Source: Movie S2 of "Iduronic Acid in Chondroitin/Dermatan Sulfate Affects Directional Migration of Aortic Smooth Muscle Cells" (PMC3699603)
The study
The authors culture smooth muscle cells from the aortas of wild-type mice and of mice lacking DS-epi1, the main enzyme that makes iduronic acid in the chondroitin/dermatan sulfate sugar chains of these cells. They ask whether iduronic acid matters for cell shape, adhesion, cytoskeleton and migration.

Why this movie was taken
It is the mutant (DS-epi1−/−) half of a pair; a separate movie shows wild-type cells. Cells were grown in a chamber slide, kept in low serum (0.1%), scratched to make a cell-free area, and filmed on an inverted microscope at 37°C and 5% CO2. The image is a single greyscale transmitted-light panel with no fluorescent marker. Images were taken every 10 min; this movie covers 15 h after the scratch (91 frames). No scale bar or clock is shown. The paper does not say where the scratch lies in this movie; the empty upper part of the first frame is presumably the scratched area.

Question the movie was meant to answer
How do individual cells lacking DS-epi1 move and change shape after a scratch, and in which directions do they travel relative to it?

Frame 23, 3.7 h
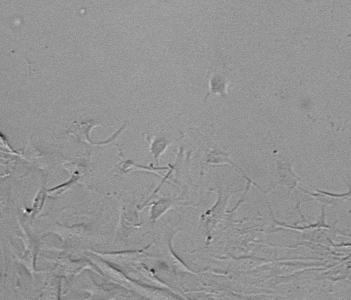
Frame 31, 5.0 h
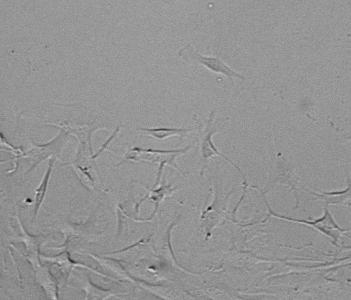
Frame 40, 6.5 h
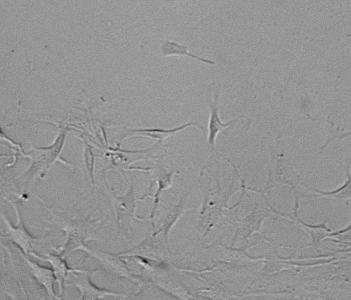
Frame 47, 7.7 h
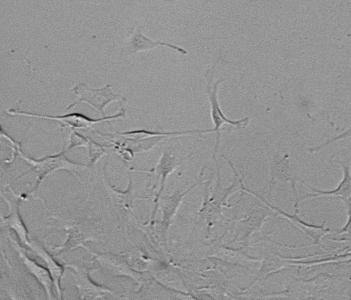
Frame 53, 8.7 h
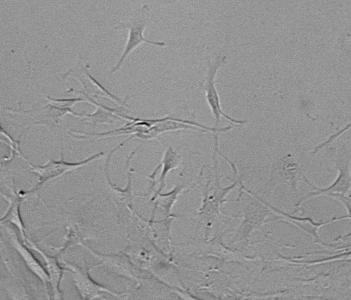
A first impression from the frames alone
A held tail goes with persistent travel, and losing or shortening the tail goes with loss of direction. Seen: the lead cell loses its tail by 2.8 h, spreads sideways, becomes compact by 3.7 h and re-elongates on a new axis. It glides steadily from about 6 to 7.7 h with a tail, and the glide ends at about 8.0 h as that tail shortens. The tailed cell advances furthest from 8.7 to 11.8 h with its rear fixed and its tail stretching, then gains no gapward ground as the rear draws in from 13 h. The flat left-hand cell advances with a tail still stuck. Inference: the tail may store polarity by keeping myosin and RhoA activity at one end, so rear attachment may steer these cells rather than only brake them. Known: sudden tail release can trigger spreading in other mesenchymal cells. Counterexample: the tailed cell kept moving after its first tail parted at 6.3-6.5 h, although other rear strands remained.

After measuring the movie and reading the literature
Tail loss and turning agree in one cell
Of three mutant mouse artery muscle cells followed across a scratch, one turned more while its tail was shortening, yet that same cell also ran straight for about an hour with no tail, and another stalled while its tail was still long, so the film does not show that a held tail keeps these cells on course.

Tests the claim needs come first. Cutting a tail, or imaging myosin or RhoA, cannot be done on this film, so cause and mechanism are untested. The test that can be run, whether turning is larger while a tail shortens, gives a split answer: yes in 1 of 3 mutant cells, no in 1, undecided in 1.

The lead cell agrees with the first reader. It turned by 38 degrees on average per half-hour step while its tail was shortening and by 12 degrees otherwise, and no shifted version of the record matched that. Timing leans towards shortening first, but broadly, in a single autocorrelated track. Its first recoil, at 2.0 to 2.7 h, came with a turn of about 55 degrees.

The same cell also limits the idea. For about an hour after that recoil it ran with no narrow tail, as straight and nearly as fast as in its later tailed glide. It then turned again later in that tailless spell, so absence of a tail goes with both behaviours. During the glide the tail was not held but towed, its tip moving with the body. At the end of the glide, braking and shortening began together within error, and the tip kept its speed about four frames longer: the body stopped and the tail caught up.

The tailed cell does not fit. It stalled at 11.2 h with its foot fixed and its tail still lengthening; the foot moved only after 13.5 h. The flat cell slowed with its tail attached and swung right as one arm reached the lead cell's rear end, so contact is the simpler reading there. One wild-type cell kept a tail of about 80 px for almost five hours while hardly moving.

Over all five tail losses, three go with a turn and two do not. The simplest account is that a tail is what the advancing body leaves attached, its length reporting the balance of front and rear, with a possible brief kick when a taut tail lets go. I put this at 0.55, for the four cells measured and no wider group.

The source paper reports direction and speed by genotype and does not discuss tails (Figs 4-6 and S1 opened). A link between tail stability and persistence is already in print for KIF1C, known to me through PMC6584639 and PMC10111864; a myosin-guarded rear is shown in neutrophil-like cells in PMC8595366. What remains new is one cell's example.

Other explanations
1. Tail stores polarity and steers (reader). For: lead-cell association and lag; tailed runs in all 3 mutant cells. Against: straight tailless hour; tailed cell shows the opposite sign; stalls with long tails. 0.15 as a rule for these cells; the molecular part is untested.
2. Sudden release of a taut tail briefly reorients the cell (retraction-induced spreading). For: lead recoil with sideways spreading and a turn of about 55 deg. Against: 1 clear event, a side protrusion already present at f13. 0.4 for that event; compatible with the best explanation.
3. Rear attachment only brakes. For: tailed cell stalls on a fixed foot. Against: no speeding up when the foot moves, though another cell touches it by then. 0.25 as a contributor.
4. Cell contact sets turns. For: flat cell at f69-71. Against: the lead cell turns with no close neighbour. 0.7 for the flat cell only.
5. Low speed makes headings noisy, so braking alone inflates turning while the tail shortens. For: the lead's second shortening occurs at 7-22 px/h. Against: with a 10 px/h floor the contrast stays 35 vs 12 deg (8 and 19 points). 0.2 as a contributor.
6. Drift, focus or splice: excluded by a check and the continuous montages.

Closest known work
Nearest opened: PMC6584639, which says the authors earlier found that KIF1C depletion affects the stability of cell tails and directional persistence, with opposite effects of myosin IIA depletion, citing Theisen, Straube and Straube 2012 (Dev Cell, 'Directional persistence of migrating cells requires Kif1C-mediated stabilization of trailing adhesions'). Same: stable tail goes with persistence. Differs: perturbation and mechanism there; here undisturbed DS-epi1 mutant cells, 1 of 3 agreeing. The 2012 paper itself was not found in the open collection.
PMC10111864 (opened): Kif1c loss lowers persistence; cites Theisen 2012 for tail length.
PMC8595366 (opened): RhoA/ROCK/myosin II at the rear limits reorientation of neutrophil-like cells; optogenetics, different cell and geometry.
PMC4796868 (opened): fibroblast persistence depends on integrin engagement and myosin II; no tail-turn timing in the passages returned.
PMC5863766, PMC7463699 (not opened, search entries only): rear- versus front-driven start of migration; FAK in rear stabilisation.
Left as new: only a single-cell example in DS-epi1 mutant cells.

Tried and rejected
Automatic segmentation failed and was replaced by hand-seeded tracking. Viewer gain saturated checks, not used. A kymograph crashed and was rerun. I first thought braking clearly preceded shortening in the glide; jittered fits do not resolve it (shortening later in 41% of resamples). My first draft said tails do not steer these cells; the turning test went partly against that, so the claim is narrowed and its probability lowered from 0.75 to 0.55. Not done: blind scoring, all fringe cells, laser cutting or reporters (the last two need new experiments).

